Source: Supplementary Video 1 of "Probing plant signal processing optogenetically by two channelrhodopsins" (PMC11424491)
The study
The authors put light-gated ion channels into tobacco leaves (Nicotiana tabacum and N. benthamiana), switch them on with green light, and test what ion fluxes and voltage changes do in plant signalling. One tool is XXM 2.0, a channelrhodopsin engineered for calcium conductance; the Ret- construct also makes the retinal it needs.

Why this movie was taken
It is part of testing XXM 2.0 in living leaf cells. Mesophyll of a transiently transformed N. benthamiana leaf, with the lower epidermis peeled off, expresses Ret-XXM 2.0 and the cytosolic calcium sensor R-GECO1 (brighter when calcium rises). Green light is 532 nm, 180 µW mm-2, described elsewhere in the paper as local; the caption does not say when or where it is given. Left: grey image, apparently bright field. Right: false-colour image, presumably R-GECO1 with blue low and yellow to red high; no colour scale is given. The printed clock runs from 0.0 to 2132.0 s, about 5 s per frame. Scale bar 50 µm.

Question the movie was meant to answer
Does cytosolic calcium change in mesophyll cells when green light is applied, and if so where, when and for how long?

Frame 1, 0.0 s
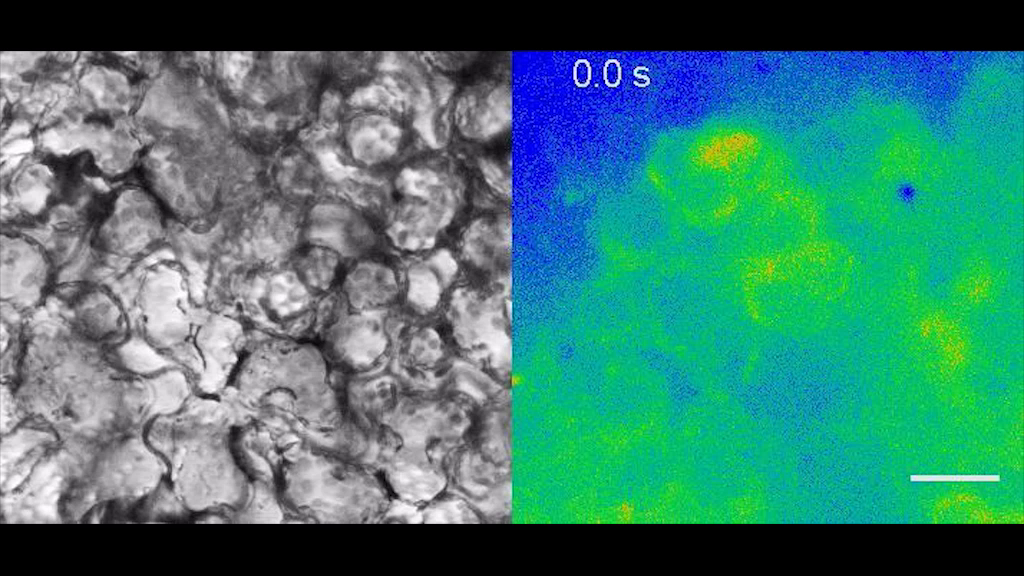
The tissue is spongy mesophyll, exposed by peeling off the lower epidermis: rounded and lobed photosynthetic cells, roughly 30 to 60 µm across, many with chloroplasts visible as granules inside. In cells like these, a large vacuole presses the cytosol into a thin layer under the plasma membrane. Resting cytosolic calcium is typically near 100 nM, kept low by pumps and exchangers against far higher levels in the wall space and vacuole, so opening even a modest calcium conductance can send a strong signal. XXM 2.0 supplies that conductance on demand, using retinal made by the cell itself, and R-GECO1 reports the result. The experiment asks whether green light alone raises calcium, whether the rise stays where the light falls, and how quickly the cells clear it.

At the start the cells are probably near rest. R-GECO1 is low to moderate and uneven: a few cells show brighter rims and patches, the strongest along one side of a rounded cell, while one neighbouring area is almost dark. R-GECO1 brightness also depends on sensor amount and cytosol thickness, so this pattern may reflect patchy transient expression rather than calcium differences. A single frame cannot separate these, nor exclude slight channel activation by the sensor's own excitation light.

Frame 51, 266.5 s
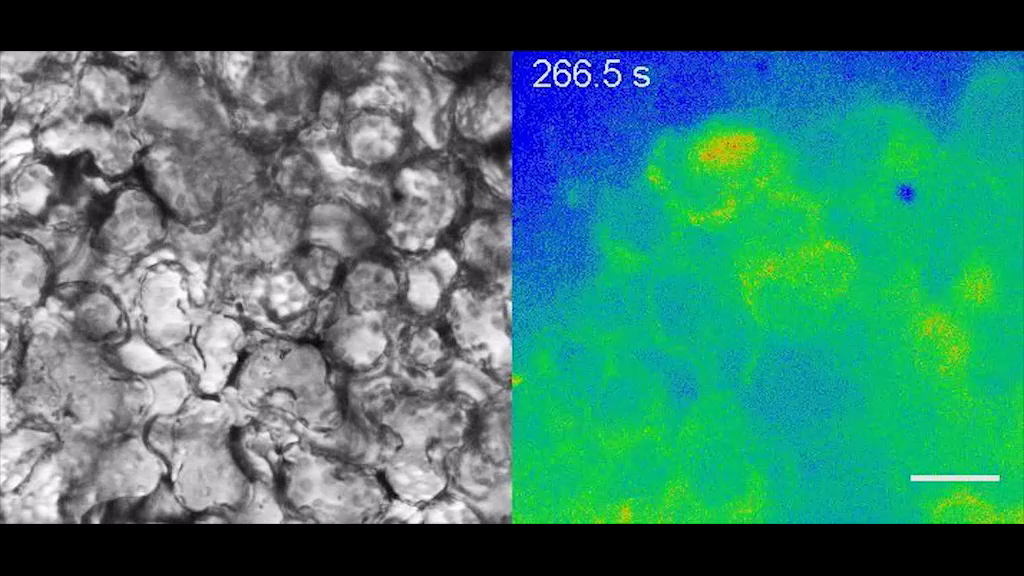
Cytosolic calcium stays near a baseline for these four and a half minutes, with only a small, slow drift. R-GECO1 in the rounded cell's patch and arc strengthens gradually over the first two minutes or so, holds, and then begins to ease. The change is small but larger than the flicker between moments, while most dimmer areas hardly change. No wave crosses the tissue and no cell shows an abrupt rise. In bright field the cells hold their shape, so peeling has caused no visible collapse or shrinkage.

The fixed pattern of bright and dim cells still favours differences in sensor amount and cytosol thickness, although steady differences in resting calcium remain possible. The drift is probably the peeled tissue settling slightly through the focal plane, because the cells also shift slowly in bright field; a mild calcium adjustment after peeling is the alternative. Imaging light does not appear to open enough XXM 2.0 to load the cells progressively, though a small constant leak balanced by pumps and exchangers would go unseen. Most likely this is the control period before green light, but the stimulus is not marked, so a lack of response cannot be excluded.

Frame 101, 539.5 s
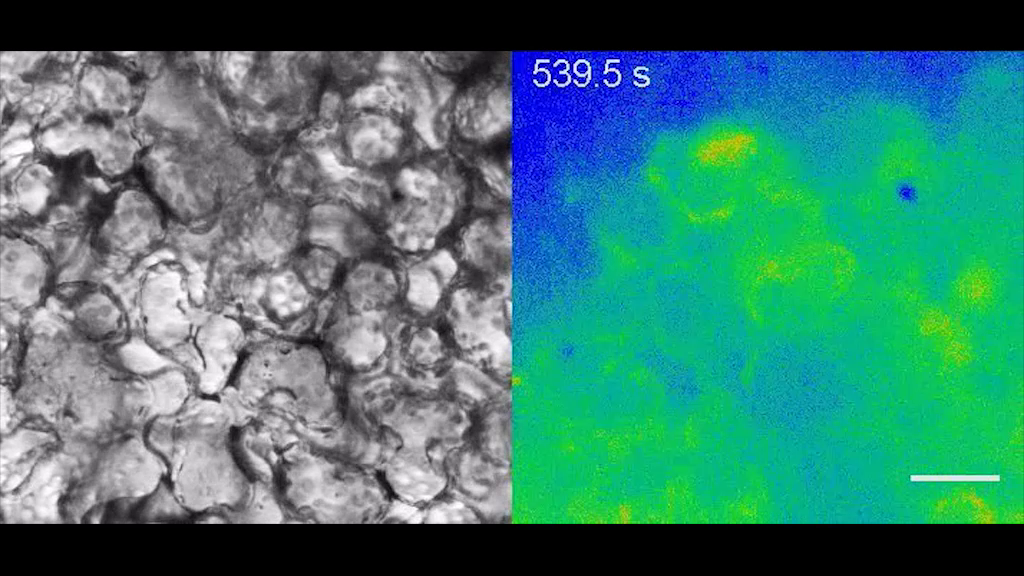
Cytosolic calcium still rests near baseline nine minutes in. The same mesophyll cells keep the brightest R-GECO1 rims and patches, and no cell flashes, ramps up or passes a signal to a neighbour. The rounded cell's patch and arc, and to a lesser degree the central cell's patch, fade slowly and by more than flicker, while the lower cells and the compact spot in the group to the right hold their level.

Uniform sensor bleaching would dim all of them, so the local fade is more likely a slow change of focus or cytosol position, or a small fall in resting calcium in those cells. The absence of any general upward creep strengthens the case that pumps and exchangers match whatever leak XXM 2.0 allows under imaging light. The cells also keep their outlines in bright field, so nothing suggests that they are losing turgor or dying. Most likely effective green light has not yet been given here. A brief response falling between the sampled moments, or a stimulus too weak or outside this field, cannot be ruled out.

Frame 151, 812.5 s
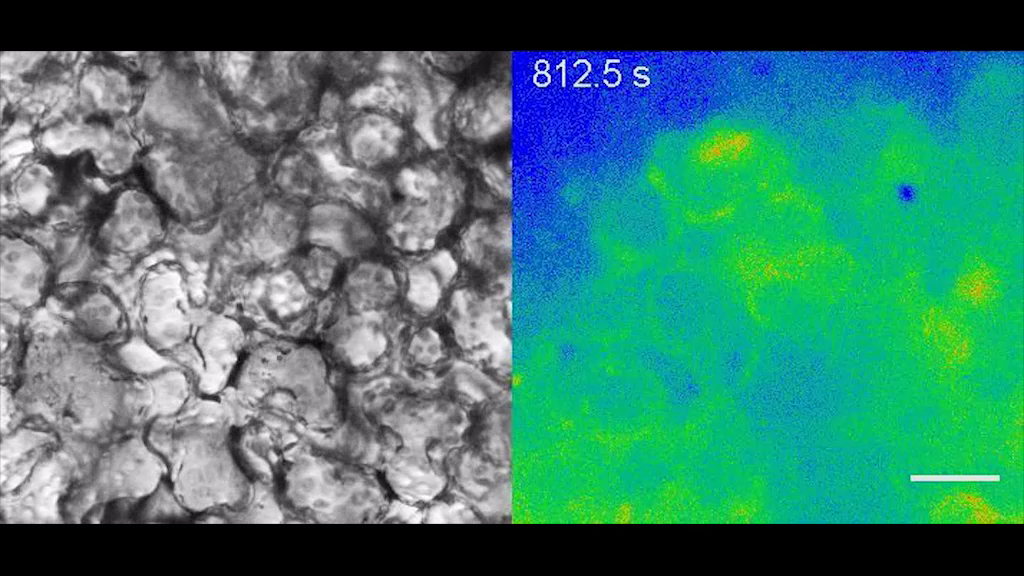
Cytosolic calcium stays at rest in most cells for another four and a half minutes. The rounded cell's R-GECO1 patch and rim, which had been fading, level off, its neighbours keep their lower levels, and no rise travels between cells. The compact spot in the group to the right is the exception: it brightens at about 570 s, partly falls back, and ends slightly stronger than it began.

That change exceeds flicker but stays in one compact site while the site beside it and the central cell hold, so it is probably a nucleus or thick cytosol moving through the focal plane; a small local calcium rise cannot be excluded. Since the fade in the rounded cell has stopped and others never faded, general bleaching is unlikely, and enough working sensor remains to report a rise. The cells keep their outlines, with no visible sign of calcium overload or collapse. Whatever XXM 2.0 activity the imaging light causes, it does not visibly build up calcium over more than 13 minutes. This still looks like baseline, although no stimulus is marked.

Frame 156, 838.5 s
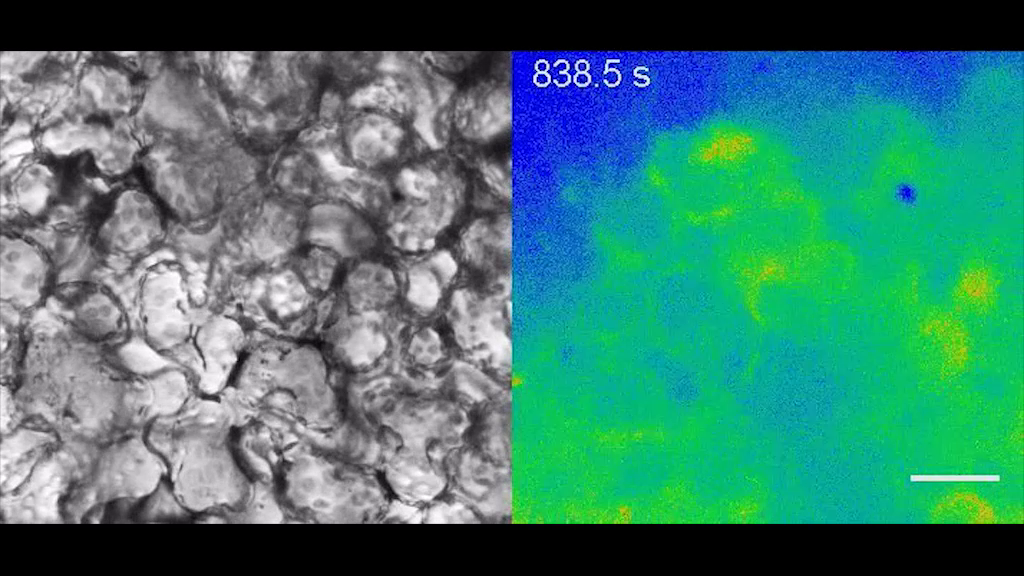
Cytosolic calcium remains at its resting level in nearly all these mesophyll cells over the next 26 s. The rounded cell keeps its strong R-GECO1 patch and the fainter arc along its opposite side, the dim neighbours stay dim, and nothing spreads from cell to cell. Only the compact spot in the group to the right brightens by more than flicker, and the central cell's patch does not fall.

The compact spot strengthens alone, as it did earlier, so this is probably a nucleus or thick cytosol shifting into focus, though a small local calcium rise is possible. Sampling is every 6.5 s, so a synchronous rise lasting tens of seconds should have shown up; only very brief or very small transients could escape. Either XXM 2.0 is still mostly closed or the calcium it admits is removed as fast as it enters. Sustained effective green light on these cells therefore seems unlikely here, although no stimulus is marked.

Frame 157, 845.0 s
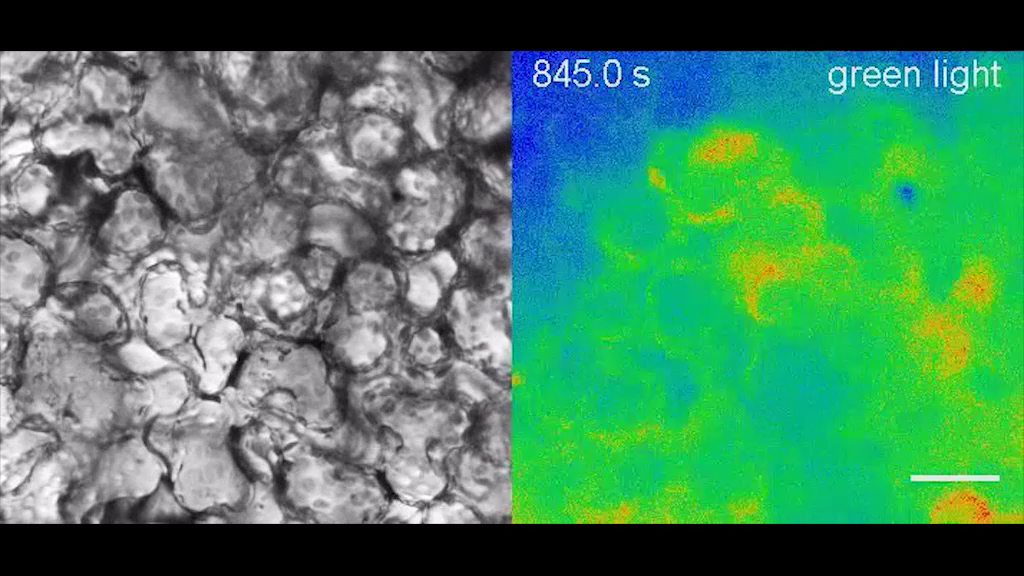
Cytosolic calcium has probably begun to rise in many mesophyll cells at once, just as the movie first marks green light. Within 6.5 s, R-GECO1 brightens along the rims and patches of the rounded cell, in the central cell and in the cells to its right, and rims that were barely visible now stand out. The likely cause is that light isomerises retinal in XXM 2.0, the channel opens, and calcium runs down its steep gradient into the thin cytosol. The depolarisation that follows might also recruit the cells' own channels, but this movie cannot show that.

The rise appears together in separate cells with no travelling front, which fits direct activation in each cell better than relay between neighbours. Part of it may be optical, because 532 nm light can also excite R-GECO1 and the nearly dark area brightens slightly too; a signal outlasting the light would argue for calcium. The label confirms that the preceding period was baseline.

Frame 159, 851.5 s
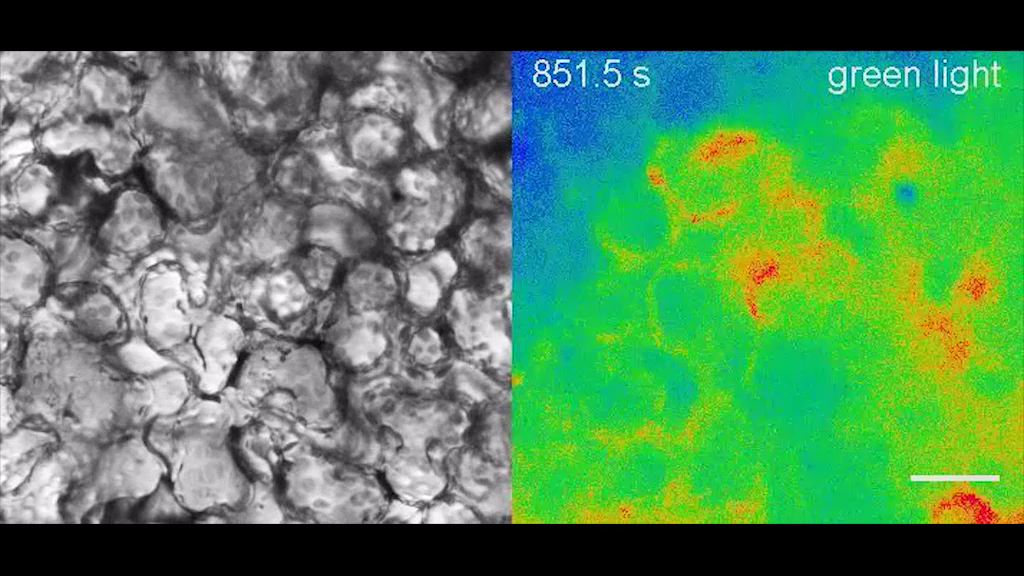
Cytosolic calcium keeps climbing in many mesophyll cells while green light is marked, so influx through XXM 2.0 probably still outpaces pumping and buffering. R-GECO1 brightens by about as much again as in the first marked step, in the rounded cell's patch and opposite arc, the central cell's crescent, the group to its right and the cell near the scale bar. Two dimmer neighbours below and beside the rounded cell now show thin, clear rims around interiors that brighten only about half as much, as expected if calcium rises in the cytosol pressed around a large vacuole and some of its light spreads across the interior.

A second step as large as the first favours calcium accumulation over a purely optical change, which should jump at once and then level off, although the first marked frame may have caught only part of the light. The rim pattern does not settle this, because directly excited sensor would also shine there. The cells still rise together with no travelling front, and in bright field they keep their shape, so any mechanical response is not yet visible.

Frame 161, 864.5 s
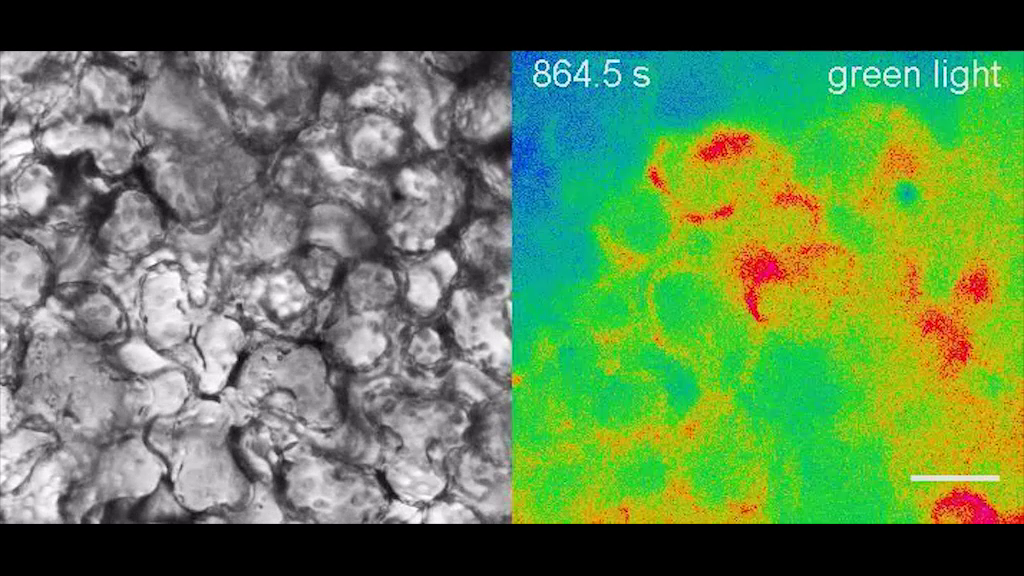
Calcium probably continues to accumulate in the cytosol about 20 s into the marked green light, with influx through XXM 2.0 still ahead of pumps and exchangers, but by a narrowing margin. R-GECO1 brightens at both successive steps in the rounded cell's patch and opposite arc, the central cell's crescent, the cells to its right and the one near the scale bar. Each step is smaller than the one before, so the cells are approaching a peak. This climb over several steps strengthens the calcium reading, since constant light exciting the sensor directly should add a fixed amount at once.

The central cell's signal now also stands out along its upper edge, but that edge was already faintly bright, so rising calcium has probably made it clearer rather than a wave having spread there. Cells still rise together, although the lower cells on the side away from the scale bar climb more slowly. The brightest sites gain most, which may reflect more sensor or thicker cytosol as much as larger influx; dimmer vacuole-filled interiors rise less, perhaps through out-of-focus light. In bright field, the cells show no shrinkage or collapse.

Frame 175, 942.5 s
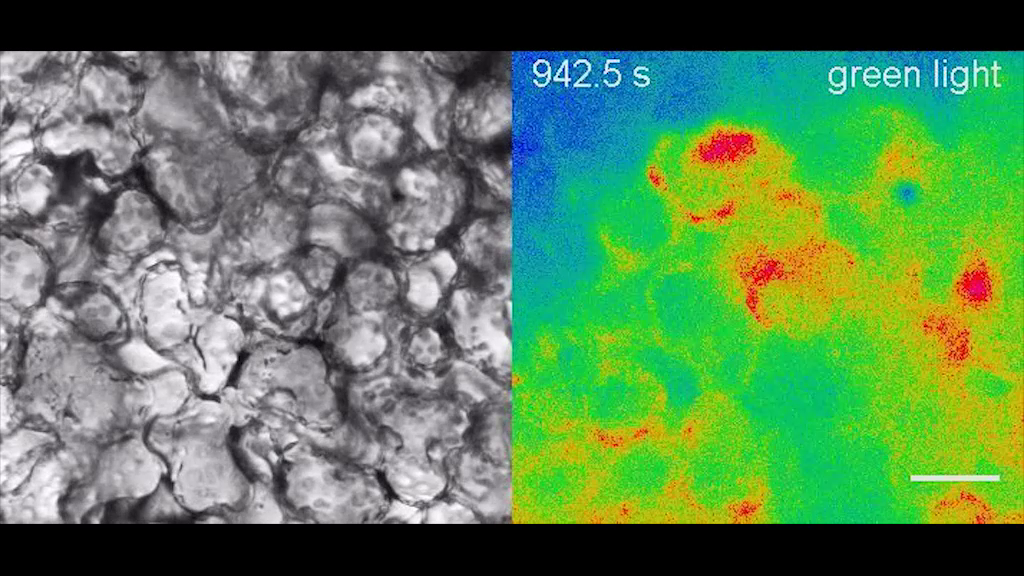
Cytosolic calcium probably peaks at slightly different times in different cells and then falls while the green-light mark is still on, so removal now exceeds influx. R-GECO1 peaks about 25 to 35 s after the mark appears in the cell near the scale bar and the rims of the dim neighbours, at 40 to 45 s in the central cell, and only at 50 to 65 s in the rounded cell's patch and the compact spot to the right. The lower cells away from the scale bar hold a broad maximum for longer still. Pumps and exchangers, several of which need a calcium rise to become active in plant cells (PMC5853299), probably catch up; XXM 2.0 desensitisation or a smaller driving force after depolarisation could also reduce influx.

The rounded cell's main patch, the compact spot and a rim among the lower cells remain strong because they turn over later, which may reflect different expression, cytosol volume or clearance. Such staggered peaks make uniform sensor bleaching insufficient as the sole explanation, though bleaching may contribute. The delays do not form a front moving from cell to cell. The label does not show whether the light is continuous or constant. Bright-field outlines hold, so calcium falls without visible cell collapse.

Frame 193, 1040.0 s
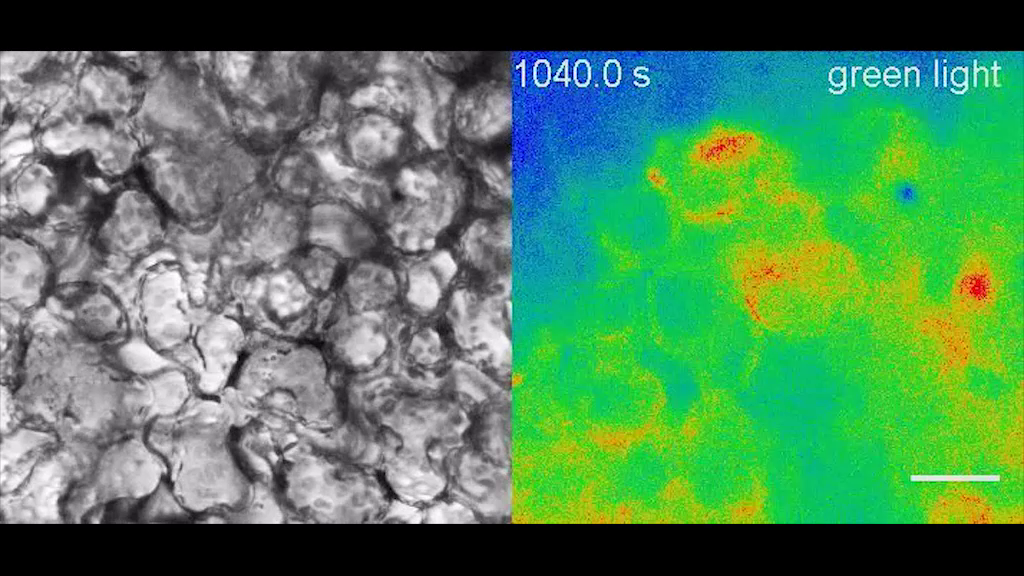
Cytosolic calcium probably keeps falling in most mesophyll cells under the marked green light, quickly until about 990 s and more slowly afterwards. R-GECO1 fades early in the central cell's crescent and in the rims of the dim cells beside the rounded one. The rounded cell's patch and the compact spot to the right shrink later, and the lowest cells away from the scale bar are slowest of all. A slowing decline suggests that removal and the remaining XXM 2.0 influx are approaching a new balance. Pumps and exchangers may have become more active, or the channel may be passing less calcium; the movie cannot separate these.

The sites that stayed strong are now fading too, so the earlier difference in recovery was largely one of timing. The nearly dark area dims along the same course, as expected if it mainly collects out-of-focus light from the cells, though bleaching may contribute to the general fall. No travelling wave or second rise appears, and the cells keep their bright-field outlines, with no sign of collapse.

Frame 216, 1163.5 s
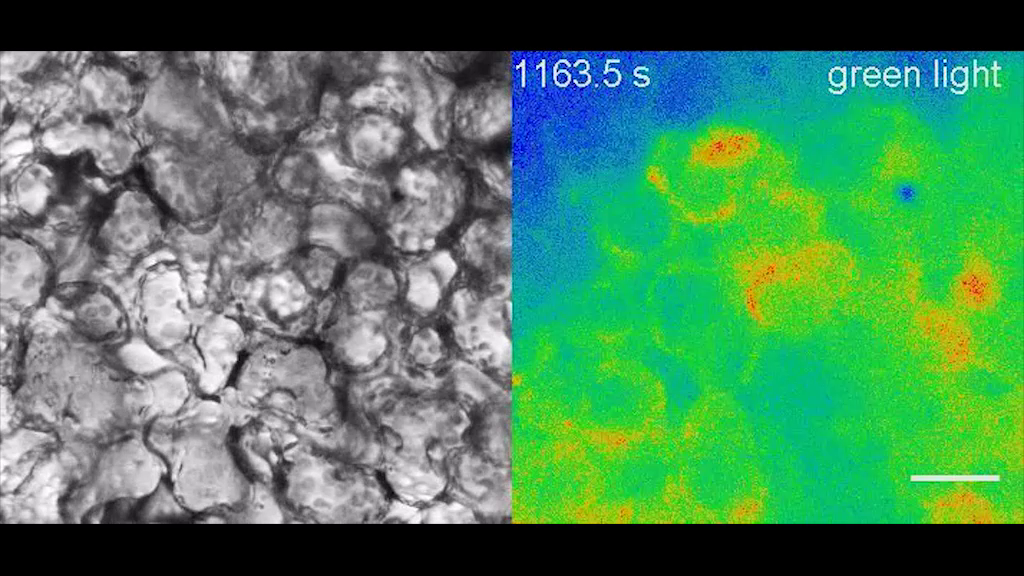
Cytosolic calcium has probably settled near a new, raised balance, with the calcium XXM 2.0 still admits almost matched by pumps and exchangers more than five minutes into the marked green light. R-GECO1 now declines only slightly: the central cell's crescent barely changes, and the rounded cell's patch loses a little strength. The compact spot to the right slips slowly until about 1118 s and then weakens faster, so the slowest site is still coming down. Across the tissue the signal stays well above its level before the light, by roughly 40% of the peak rise on the display scale, so adaptation under light is partial rather than complete.

The rounded cell's lower arc and the dim neighbour's rim look crisper at the end, probably from lower surrounding haze, since they do not actually brighten. Directly excited sensor could add a constant amount to this plateau. No new transient or wave appears, and the cells keep their bright-field outlines, so five minutes of marked light has not visibly collapsed them.

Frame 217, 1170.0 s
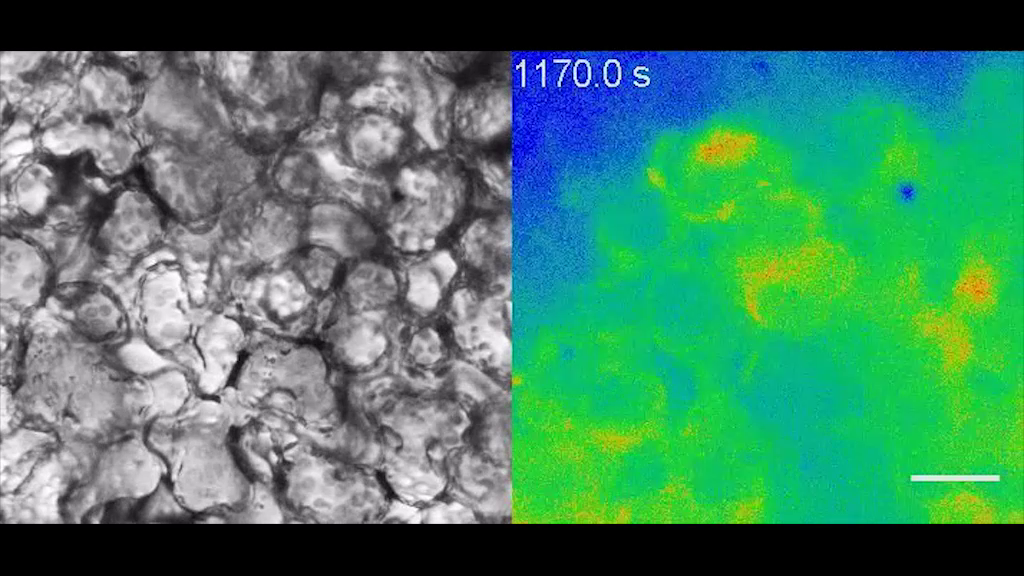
Cytosolic calcium has probably begun to drop across the mesophyll as the green-light mark disappears, after about 325 s of marked light. If XXM 2.0 closes in the dark, influx falls while pumps and exchangers keep exporting calcium, tipping the near-balance toward clearance. R-GECO1 dims within one 6.5 s step, after a long stretch of almost no change: the rounded cell's patch and lower arc weaken, the central cell's crescent thins, and the rims of the dim neighbours fade.

Only about half of the remaining light-induced signal goes in this step, so any direct excitation of the sensor by 532 nm can explain at most about half of the plateau, provided the light was fully off. The nearly dark area also dims, but it has followed the cells throughout and so probably carries their out-of-focus light rather than a separate optical signal. Further decline would favour calcium clearance; an immediate plateau would favour an optical step. Bright-field outlines show no abrupt mechanical response.

